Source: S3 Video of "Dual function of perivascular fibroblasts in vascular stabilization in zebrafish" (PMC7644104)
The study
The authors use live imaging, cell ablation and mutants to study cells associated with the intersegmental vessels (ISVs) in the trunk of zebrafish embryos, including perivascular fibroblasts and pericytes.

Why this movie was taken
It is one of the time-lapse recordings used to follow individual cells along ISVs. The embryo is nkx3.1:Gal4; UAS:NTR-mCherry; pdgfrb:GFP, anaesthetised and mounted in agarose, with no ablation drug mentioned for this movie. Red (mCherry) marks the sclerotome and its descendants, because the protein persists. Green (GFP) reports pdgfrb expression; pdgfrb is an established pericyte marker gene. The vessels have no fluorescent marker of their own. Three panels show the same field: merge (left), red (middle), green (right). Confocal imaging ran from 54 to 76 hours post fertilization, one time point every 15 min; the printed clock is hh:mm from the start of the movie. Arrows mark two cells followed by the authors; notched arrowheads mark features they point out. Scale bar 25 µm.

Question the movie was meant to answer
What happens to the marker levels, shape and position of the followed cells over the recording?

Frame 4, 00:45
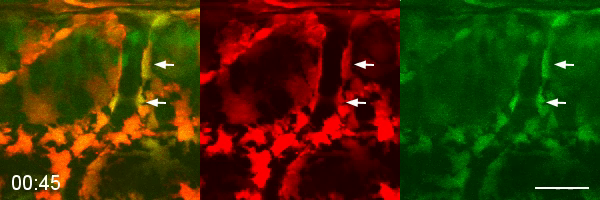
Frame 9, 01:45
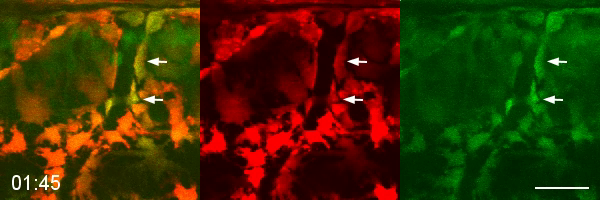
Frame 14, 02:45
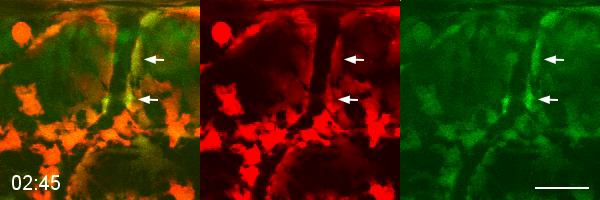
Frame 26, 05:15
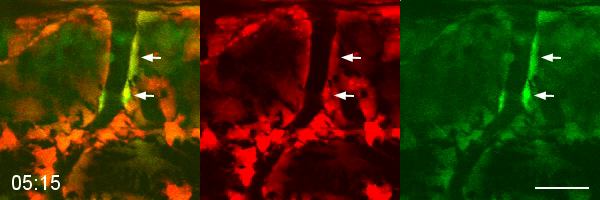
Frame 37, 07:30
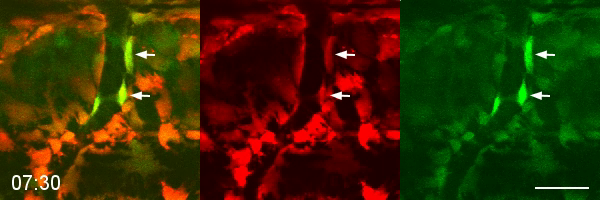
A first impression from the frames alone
A cross-vessel bridge exists before pdgfrb rises; the two bodies it joins may be one cell or linked sisters. Seen: a faint mCherry band spans the vessel in the first hour, when GFP is still weak. It persists for the whole movie and gains GFP as both bodies brighten. By 18:00 to 21:45 the opposite body, band and lower body read as one nearly continuous arc. Inference: circumferential wrapping may come before high pdgfrb expression rather than follow it. The two bodies could be lobes of one cell, sisters still joined, or two cells sharing a contact, which could help explain their similar reporter history. The movie cannot separate these.

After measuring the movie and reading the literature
Band around vessel exists before pericyte marker brightens
In one vessel of one young fish, a thin band of cell material already crosses the vessel before the two cell bodies beside it turn up a pericyte marker, as the authors' own drawing of these vessel-hugging cells would predict; the movie cannot say whether the bodies are one cell or two.

What cannot be tested comes first. The movie does not show whether the band lies in front of or behind the vessel, which cell owns it, or whether the two bodies share cytoplasm. It is one band, on one vessel, in one embryo, and neither of the two other movies gives a clear repeat.

Around trunk vessels of the zebrafish embryo, fibroblast-like cells sit on the outer wall and a few become pericytes. The first reader saw a faint band crossing the vessel between two such bodies before their pericyte marker rose.

The band is real. It is brighter than every tested lumen level above it in 89 of 89 time points in both colours, although walls on both sides there are also bright, and it travels with the bodies through about 45 pixels of drift. Its early excess is about 21 grey levels in mCherry and 15 in GFP. So it is already weakly GFP-positive, as expected of pdgfrb-low precursors. Some measurements weaken the picture: in 7 of 89 late time points mCherry does not stand out from the lumen below, around frames 46-60 its peak is mixed with other red material, and early on the two colours peak about one pixel apart. The late arc is dim in the middle, 15-18% of body signal.

So in this one case a band was in place before the strong marker rise. If it belongs to these cells, wrapping came first here. The source paper expects that: its text and Fig 3D describe fibroblasts hugging the vessel, and its Fig 7 model draws wrapping processes on pdgfrb-low cells and on pericyte progenitors before the pericyte stage. What remains new is the timing in one followed case. S2 runs the other way, its cross-vessel process becoming plain only late, though through a reporter that is itself weak early.

A physical link is not needed to explain the similar reporter history. Both bodies and the band start with the same green-to-red ratio, but so does the upper followed cell, which later leaves, and its course matches the right body at least as well as the left body does until about frame 48. Integrated GFP doubles on the right while the left gains a quarter, leaning towards two cells, with clipping and red spill as caveats.

I favour a pre-existing wrapping process of one or two precursors (72%), with a cell in another plane the main rival (20%). This is a small timing detail of a known behaviour.

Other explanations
1. A third flat cell or sheet in another plane, overlapping in the image: about 20%. For: Z-stacks were taken and the movie does not say whether it is a slice or projection; many mCherry cells surround the vessel; about 1 px early offset between channels. Against: band runs between both bodies, moves with them, and gains GFP as they do.

2. Sisters still joined by cytoplasm: about 5%. For: sclerotome progenitors typically divide 1-2 times over 24 h from 25 hpf; equal early ratios. Against: bodies separate from frame 1, no division seen, unequal GFP rise, ratio match shared by the upper cell. No common division before 54 hpf can be tested.

3. Optical or display artefact: about 3%. Against: 89 of 89 time points in both channels above all upper lumen levels between bright walls. A faint halo of the clipped right body could add to late GFP, but not to the early band.

4. Wrapping follows high pdgfrb: contradicted for this one band if it belongs to these cells; fits the lower process, which the authors mark from about frame 57, and the marked process in S2.

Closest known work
PMC7644104 (source, opened) is nearest: same cells, same hugging shape (fixed time, 3 dpf), same pdgfrb-low to high transition, and a model with wrapping before the rise. Left as new: only that one band, followed in time, is there at 54 hpf before the strong rise and persists.

PMC8537713 (review, opened in passages): weakly pdgfrb-positive precursors, mural specification in the trunk at 36-72 hpf, later proliferation and migration. General frame, not this band.

PMC9042226 (opened in passages): pdgfrb-high mural cells appear around arterial ISVs in time-lapse; about lymphatic guidance.

PMC8851476 (not opened, listing only): tunnelling nanotubes between mouse retinal pericytes; a lead only.

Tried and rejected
Matching GFP/mCherry ratios as evidence of shared cytoplasm: 0.70/0.69/0.70 for left, right and band in frames 1-7, but the upper cell has the same ratio and a similar course. First lumen trace lost the vessel and was replaced by body tracking. Automatic body finding in S2 jumped between features, so only its images were used. Left-right correlation of integrated GFP (0.63, frames 1-24) reflects a shared rising trend and was not used.

